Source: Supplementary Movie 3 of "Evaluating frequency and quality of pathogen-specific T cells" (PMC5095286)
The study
The authors develop a fluorescence microscopy assay that follows intracellular calcium in individual human CD8 T cells packed into a monolayer. Peptide added to the well binds MHC class I on the cells, so neighbouring T cells can present it to each other without separate antigen-presenting cells.

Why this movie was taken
It applies the assay to a mixed (polyclonal) CD8 T cell population purified from frozen blood cells of a healthy donor. Cells are loaded with Fluo-4 (green, brighter when calcium rises) and held on glass by a non-blocking anti-LFA-1 antibody. A background image was recorded, then the cytomegalovirus peptide NV9 was added at 10^-4 M. The same single field was imaged every 50 s for about 12 min with a 10x objective; the file has 16 frames. Quantitative measurements in the study were made at room temperature. There is no clock or scale bar in the frames, and the exact frame of peptide addition is not marked; the first frame is presumably the background image.

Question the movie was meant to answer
Does calcium change in individual cells of the monolayer after the viral peptide is added, and if so in how many cells and with what timing?

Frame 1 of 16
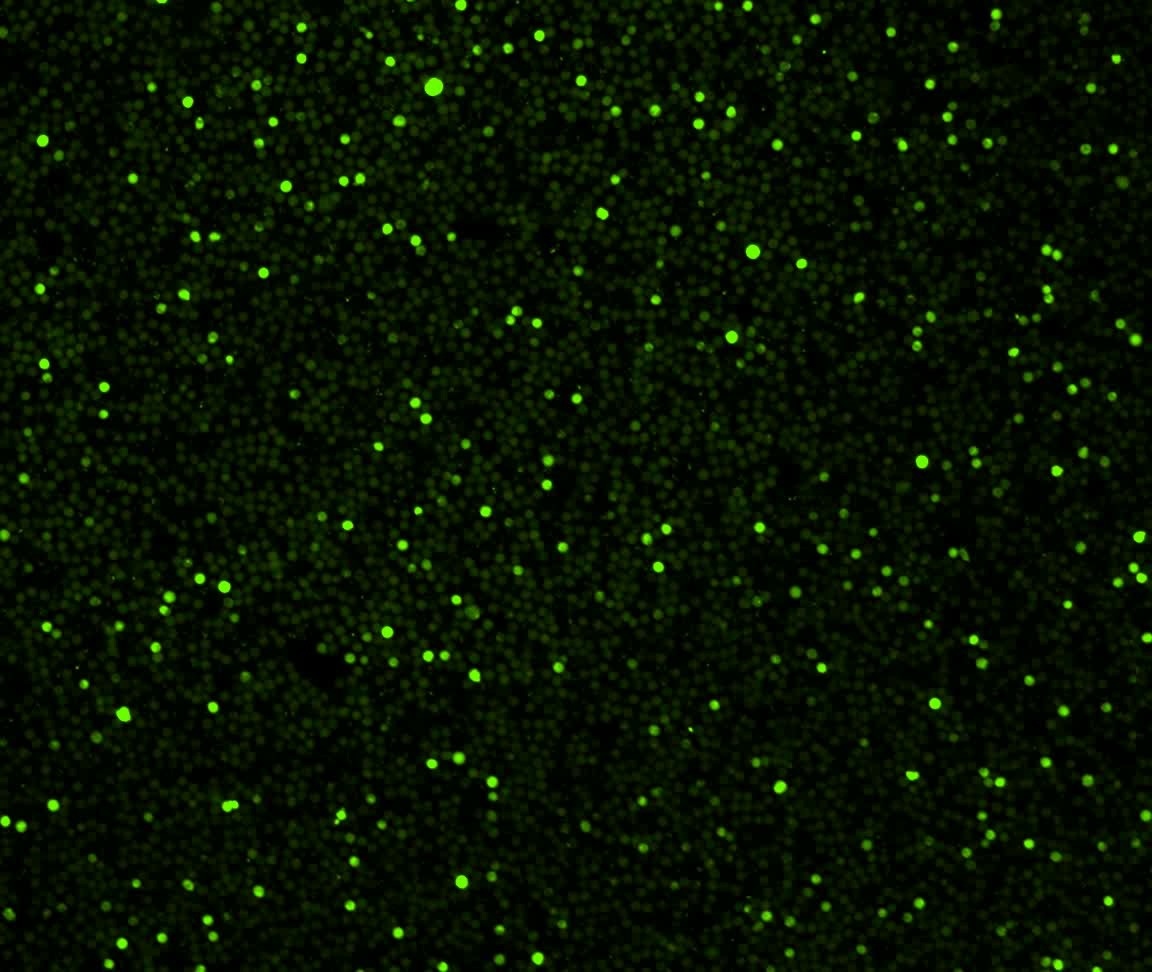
Thousands of resting human CD8 T cells sit shoulder to shoulder in a single layer, held by antibody on LFA-1, so each cell can act as both presenter and responder. Once added, NV9, known from other work as a cytomegalovirus pp65 peptide presented by HLA-A2, should bind MHC class I on any cell carrying the right allele. Only the rare clones whose receptors fit that complex should respond. In T cells generally, receptor engagement activates Lck and ZAP-70, then PLCγ1. The resulting IP3 empties the ER calcium store, and STIM proteins open ORAI channels in the plasma membrane, sustaining the rise that Fluo-4 reports.

In this presumed background image, most of the population is quiet: the round cells are nearly all uniformly dim, as expected when pumps keep cytosolic calcium low. A small minority, on the order of a few percent, is already bright and scattered singly or in pairs. If peptide is still absent, these cannot be NV9 responders. They are probably a mix of cells damaged by freezing and thawing, spontaneously signalling cells, and cells that took up more dye; the few unusually large ones may be another cell type. One intensity image cannot separate these, so a response must be judged by change within each cell.

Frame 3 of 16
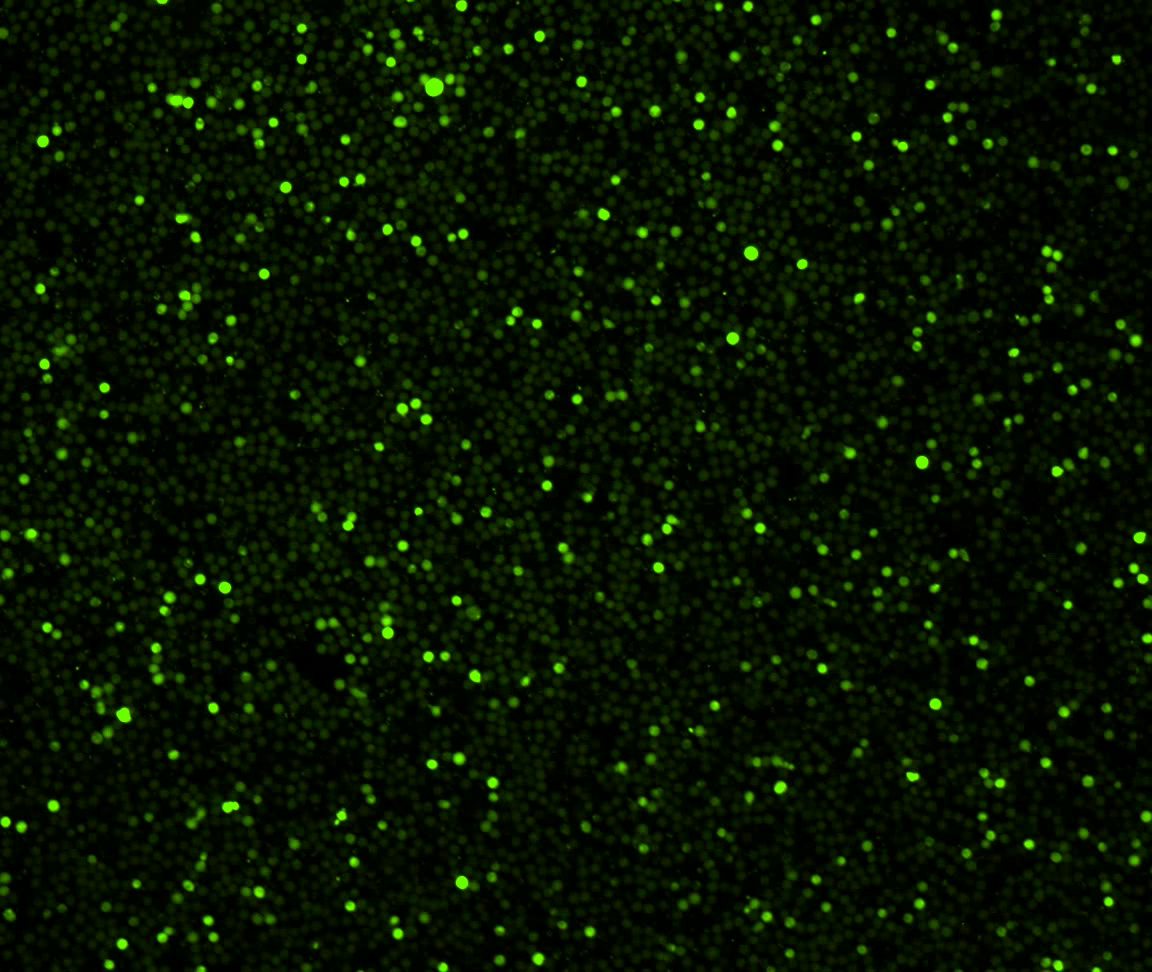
A minority of the CD8 T cells is now raising cytosolic calcium, and the onset is abrupt. Over the first 50 s almost no cell changes its Fluo-4 signal, though a few bright cells shift or vanish, perhaps moved by liquid as peptide was added. Over the next 50 s, about 140 previously dim cells brighten, scattered among neighbours that remain much dimmer. That selectivity fits clonal recognition: if NV9 is present, most cells may display it, but few would carry a matching receptor. Most responders are still round and of intermediate brightness, as if caught partway through the rise.

The cells that were bright at the start mostly stay so, supporting their exclusion as responders. The dim majority does not change measurably, so there is no general calcium rise and no illumination change that could mimic one. Some new responders sit in small groups, but across the layer they are spaced about as randomly chosen cells would be. This argues against one local disturbance setting off whole patches, though mechanically triggered entry in single cells remains possible; persistence will help test this.

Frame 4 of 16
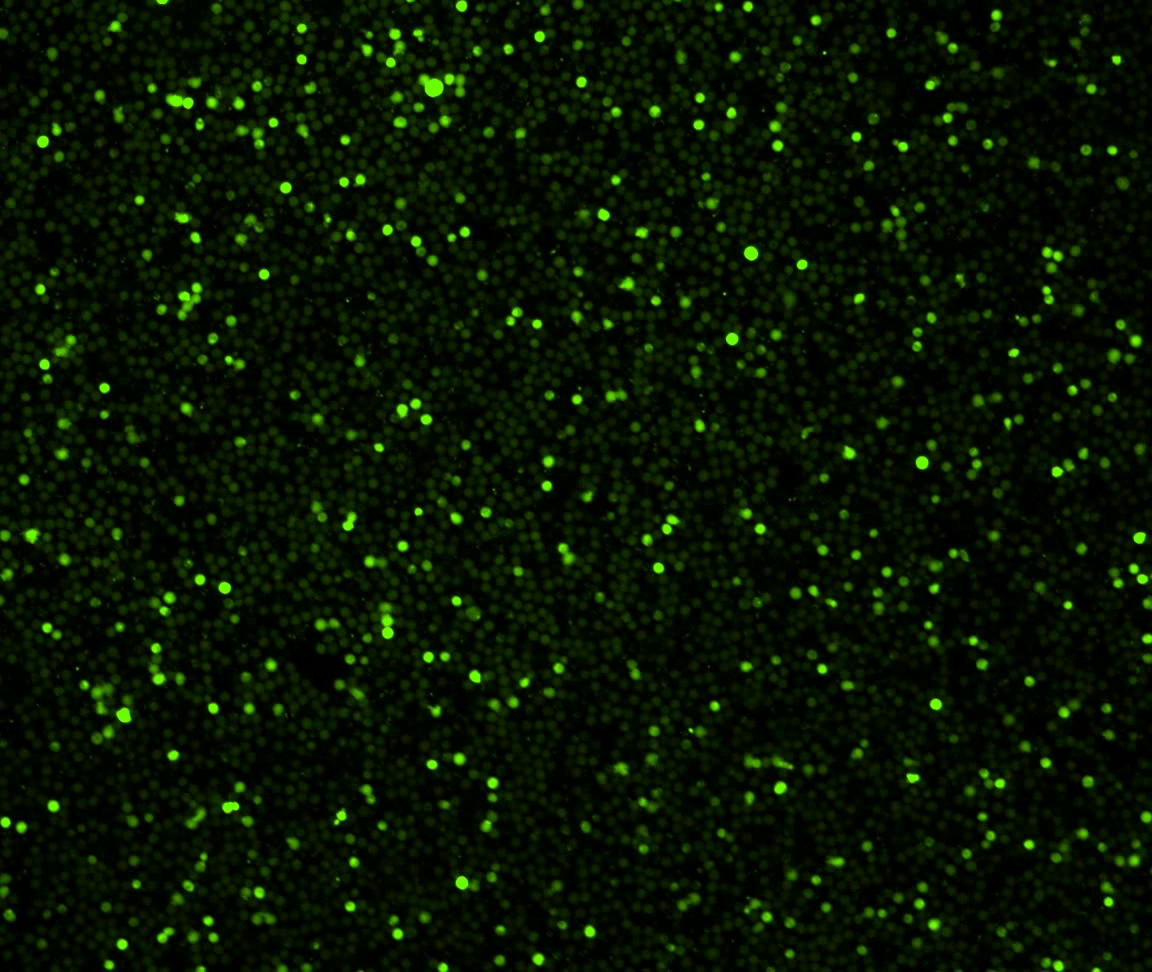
The responding CD8 T cells are holding their calcium up while further cells join, so the response is sustained and staggered. Nearly all cells that rose in the previous interval stay bright, and about three quarters climb further. About 50 others leave the dim population for the first time, some beside existing responders and some alone, while most neighbours hardly change. Persistence over another 50 s is what store-operated entry through ORAI would give, and it makes a brief mechanical transient less likely for the cells that stay up. A single brief oscillation cannot yet be ruled out at this sampling.

The spread in onset probably reflects uneven peptide arrival and MHC loading, plus differences in receptor affinity and how long each cell takes to cross its signalling threshold. Several responders now begin to lose their round outline and look elongated, while cells bright from the start stay round, so focus is not the cause; activated cells are probably changing shape or pushing against their neighbours. Peptide specificity still cannot be shown without a control peptide.

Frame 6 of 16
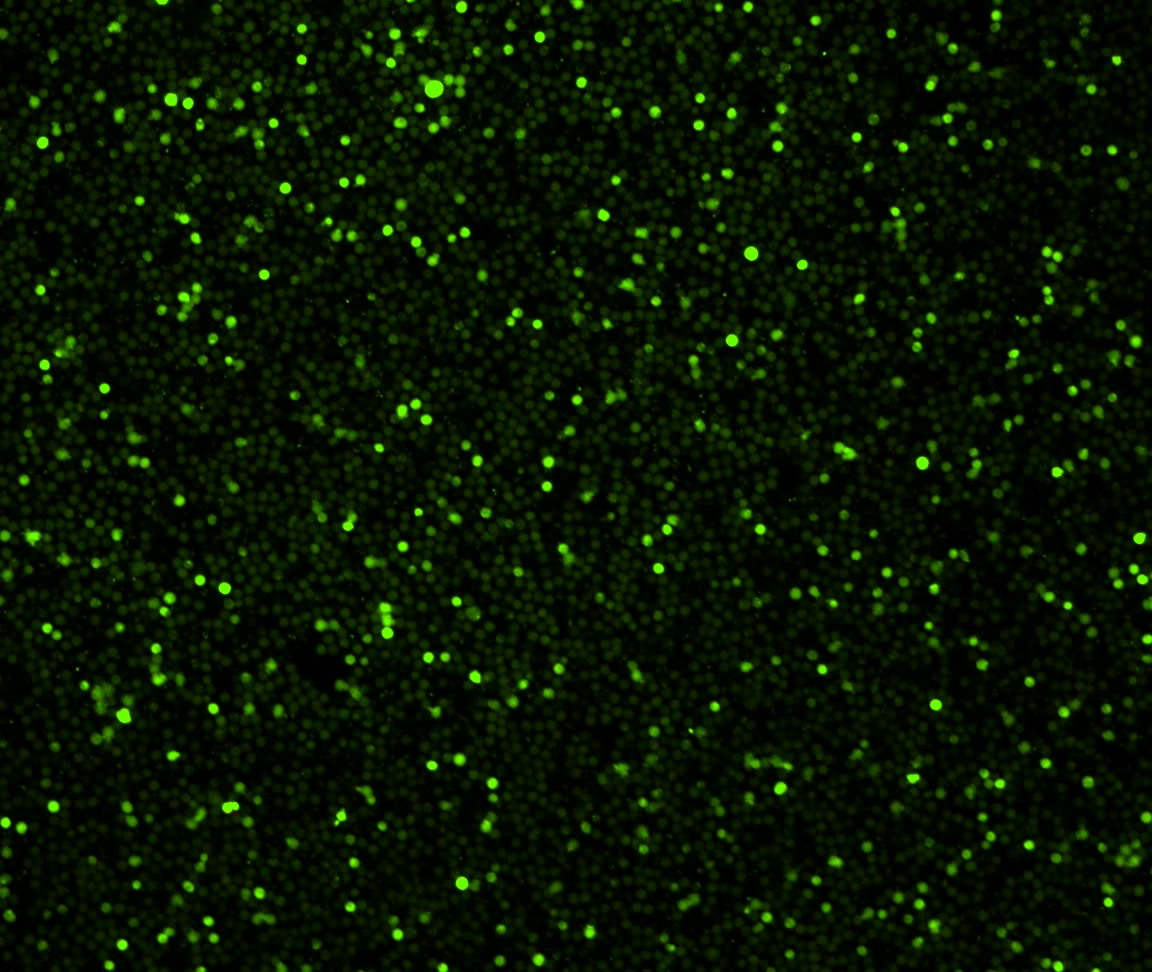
The first wave of CD8 T cells has passed its calcium peak and is easing toward a lower level, while a smaller second group is still switching on. Over these 100 s about 30 dim cells light up, including an adjacent pair that starts at the first 50 s step and brightens further at the next, so recruitment is slower than the earlier burst. About a quarter of the earlier responders have dimmed by more than 25% from their peak, but almost none has lost half its rise. This partial dimming is the usual peak-then-plateau shape: the ER stores empty, and entry through ORAI then settles against SERCA and plasma membrane pumps.

The responders are also changing shape. In about 30% of them the outline is now clearly drawn out, and their footprint is growing, while cells bright from the start stay round. A spreading cell is thinner, which probably contributes to the lower peak signal, although light summed over the whole cell also falls in the first wave. Fluo-4 bleaching is an unlikely cause, since moderately bright cells from the start hold steady. Most of the monolayer remains quiet.

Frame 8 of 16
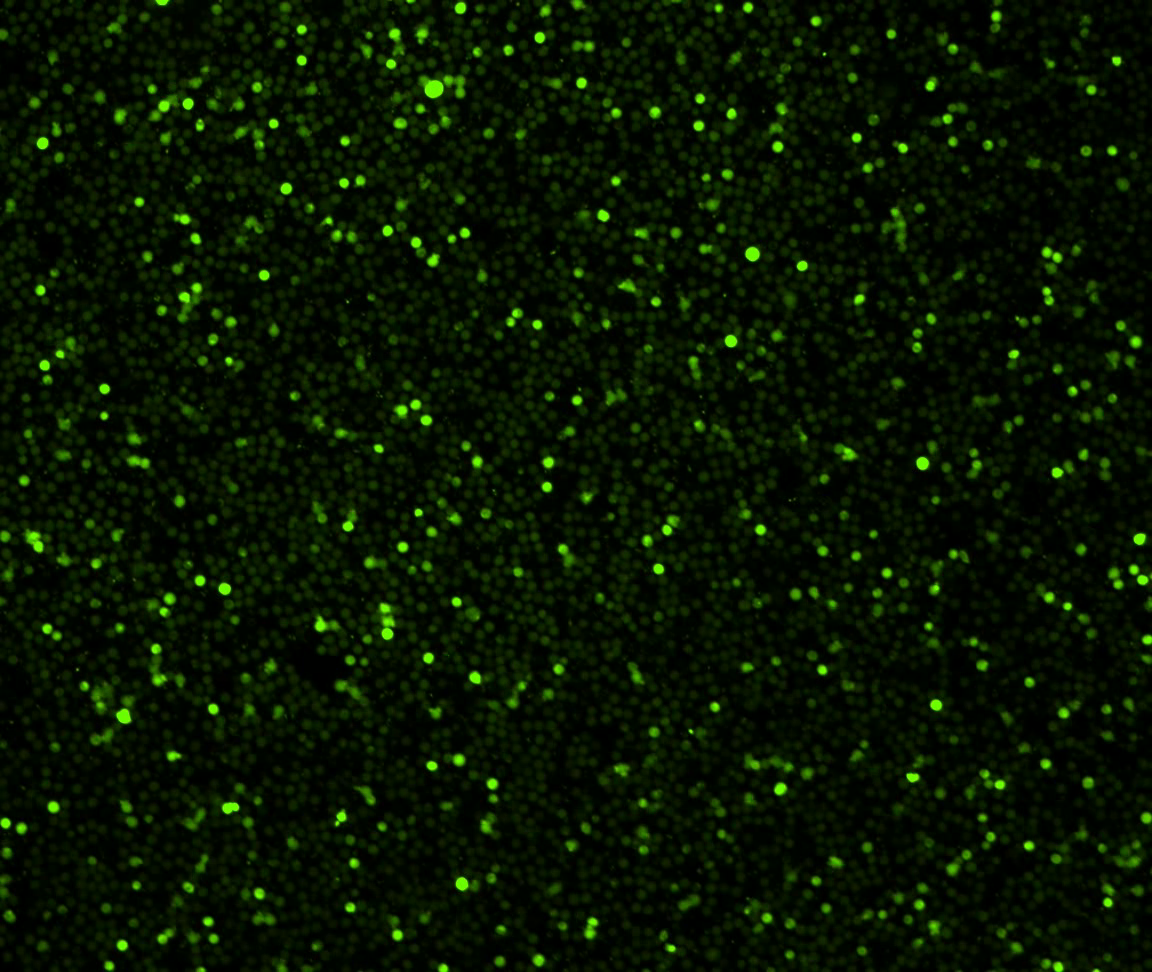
The responding pool is now close to a plateau, with a few cells entering and most holding their calcium raised while their bodies spread. Over these 100 s about a dozen dim cells rise. One climbs over both 50 s steps, while another brightens sharply in the second beside an already raised cell. Such late starts probably reflect cells that needed longer to gather enough receptor signal. One recent responder dips by about half and rebounds within the 100 s, so at least one cell is oscillating rather than simply staying up.

Earlier responders continue to dim partially, as expected if calcium clearance has caught up with entry, and nearly 40% of them are now elongated or irregular. Among cells bright from the start, one halves in the first 50 s and is gone by the end, which fits membrane rupture with dye leakage or detachment. One very bright loose cell also slides about one cell width in the second step; it has moved, not lost calcium, and neither cell is a responder. Most of the monolayer stays dim, so raised calcium in responders is not spreading generally to neighbours.

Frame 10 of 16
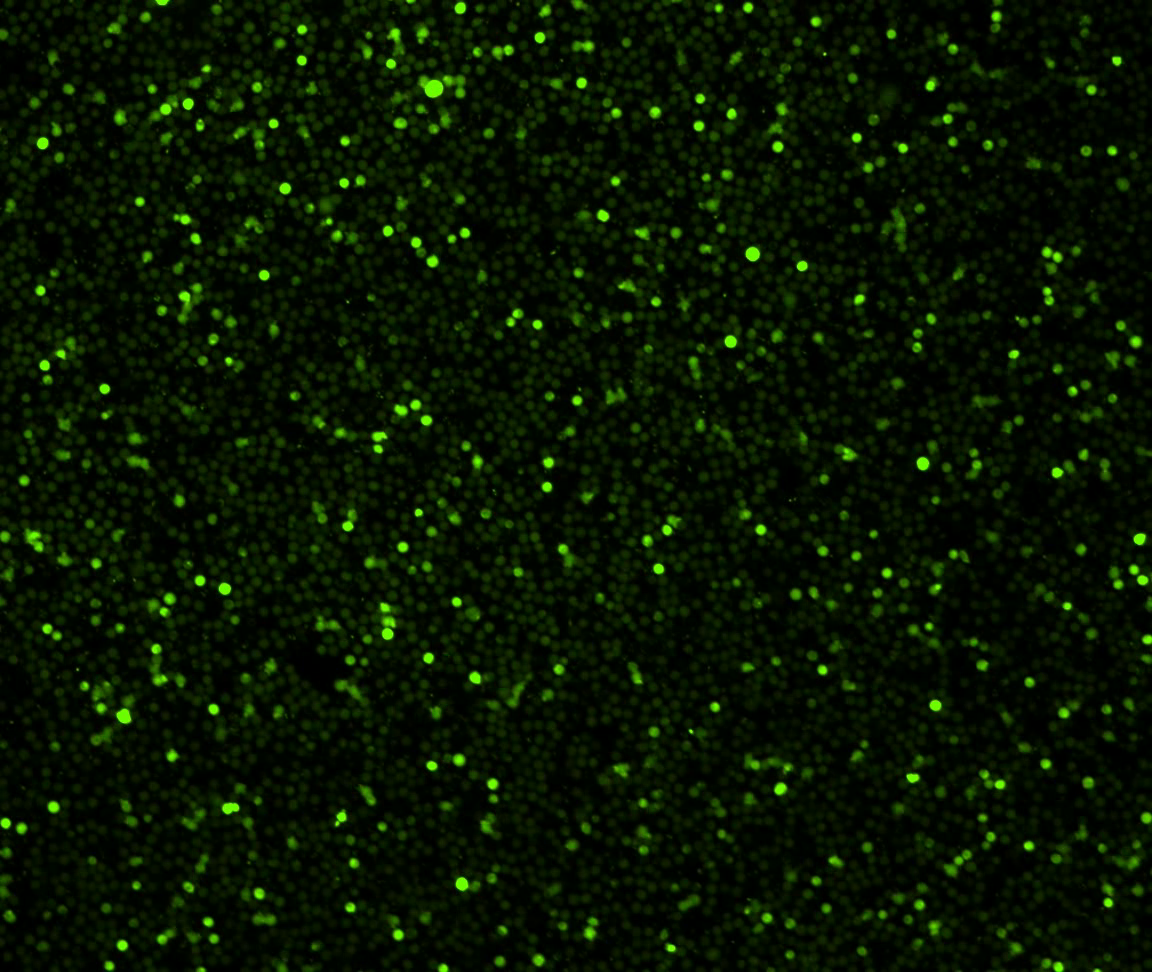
The responding CD8 T cells remain near a plateau, most holding calcium raised while about ten more join. One dim cell switches on within the first 50 s, directly beside an already bright cell, and is still high 50 s later. A few others brighten in small groups. Late starters as a whole do not lie beside raised cells more often than chance predicts in so dense a layer, so there is no sign that touching a responder recruits a neighbour.

Losses are partial. Several intermediate cells dim over both steps, as if calcium clearance exceeds entry. A few late starters are brief: one cell that had just flared falls by about half over the two steps, and another holds for 50 s and then drops by about 40%, without reaching background. The responders' outlines have meanwhile spread, with almost half of the early ones now elongated or branched, while cells bright from the start remain round. In other work, T cells spread on their partner after receptor engagement, and LFA-1 engagement enlarges that spreading (PMC6154019), so the LFA-1 antibody on the glass may favour it here. A hazy, out-of-focus patch now lies over part of the layer, perhaps a drifting cell, and should not be counted as a responder. The many cells that stay high still favour continued calcium entry over a single brief release from stores.

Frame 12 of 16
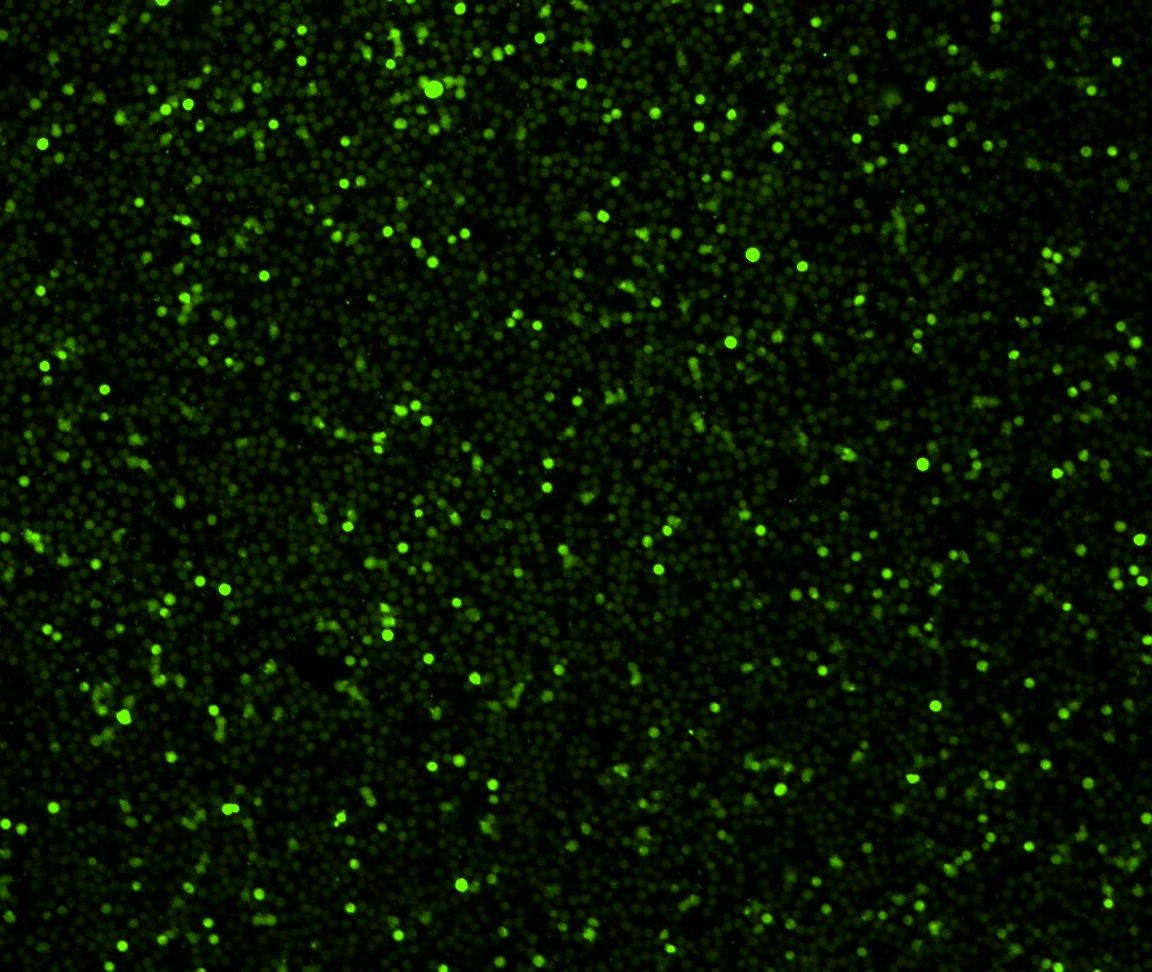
The responding CD8 T cells keep their calcium raised with very little turnover, so the pool has settled into a plateau. Most cells bright at the start of this interval are still bright 100 s later, and many have stayed high since the early burst, about 7 min ago. ER stores are small and pumps work continuously, so this persistence probably needs ongoing receptor signalling and ORAI entry. In T cells generally, sustained calcium keeps calcineurin active and NFAT in the nucleus, though this movie reports calcium only.

Recruitment continues at a trickle in both steps: in the first 50 s a few dim cells switch on, one of them isolated, and in the second a weakly raised cell touching a bright one brightens. One very bright, round cell, already bright before the response, turns dimmer and patchy in the first 50 s and is near background by the end. Detachment or rupture with dye leakage fits better than pumping, and it was not a responder. The spread, irregular shapes of the responders change little now, so shape has levelled off together with calcium. The quiet majority stays dim, even after prolonged contact with responders, which still favours selective recognition over general activation.

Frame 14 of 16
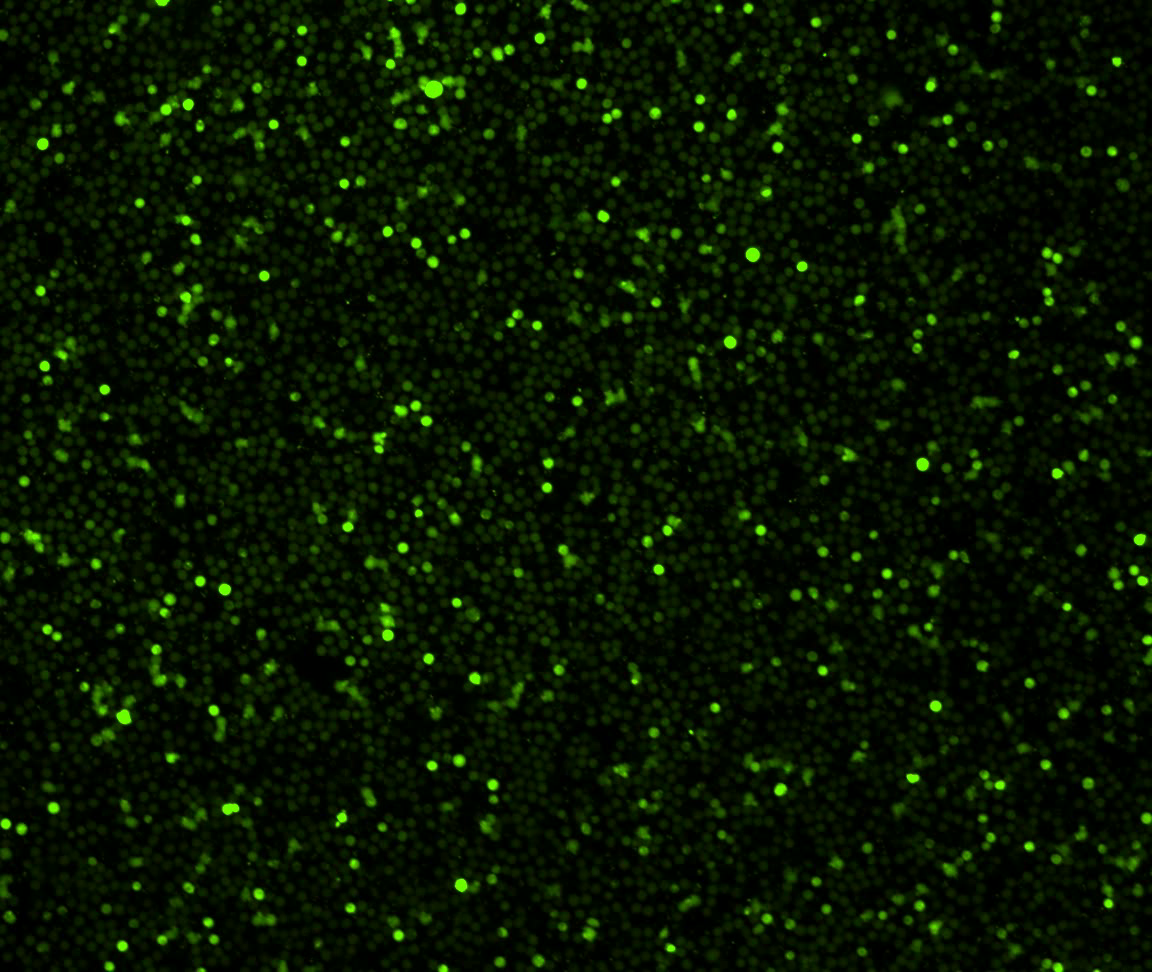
The CD8 T cells stay on their calcium plateau, with slow recruitment still adding responders more than 8 min after the early burst. In the first 50 s, at least one isolated dim cell switches on strongly, a cell touching an already raised one brightens, and an elongated, weakly raised cell brightens together with a cell touching its end. All three are still raised 50 s later, so they are not single-image flicker. Another isolated cell rises over both steps. 

Losses are few. One of a touching pair that was moderately bright from the start disappears in the first 50 s, probably by detachment or dye leakage. One late responder falls by more than half in the second step, as if clearing calcium between bursts. Most of the monolayer stays dim.

Late responders may need more time to accumulate receptor signals, or may only now have met a well-loaded neighbour. Some could also be firing spontaneously, since a single background image gives no baseline rate. Because cells join at different times, a response count should add up cells that have ever risen, rather than rely on one frame.

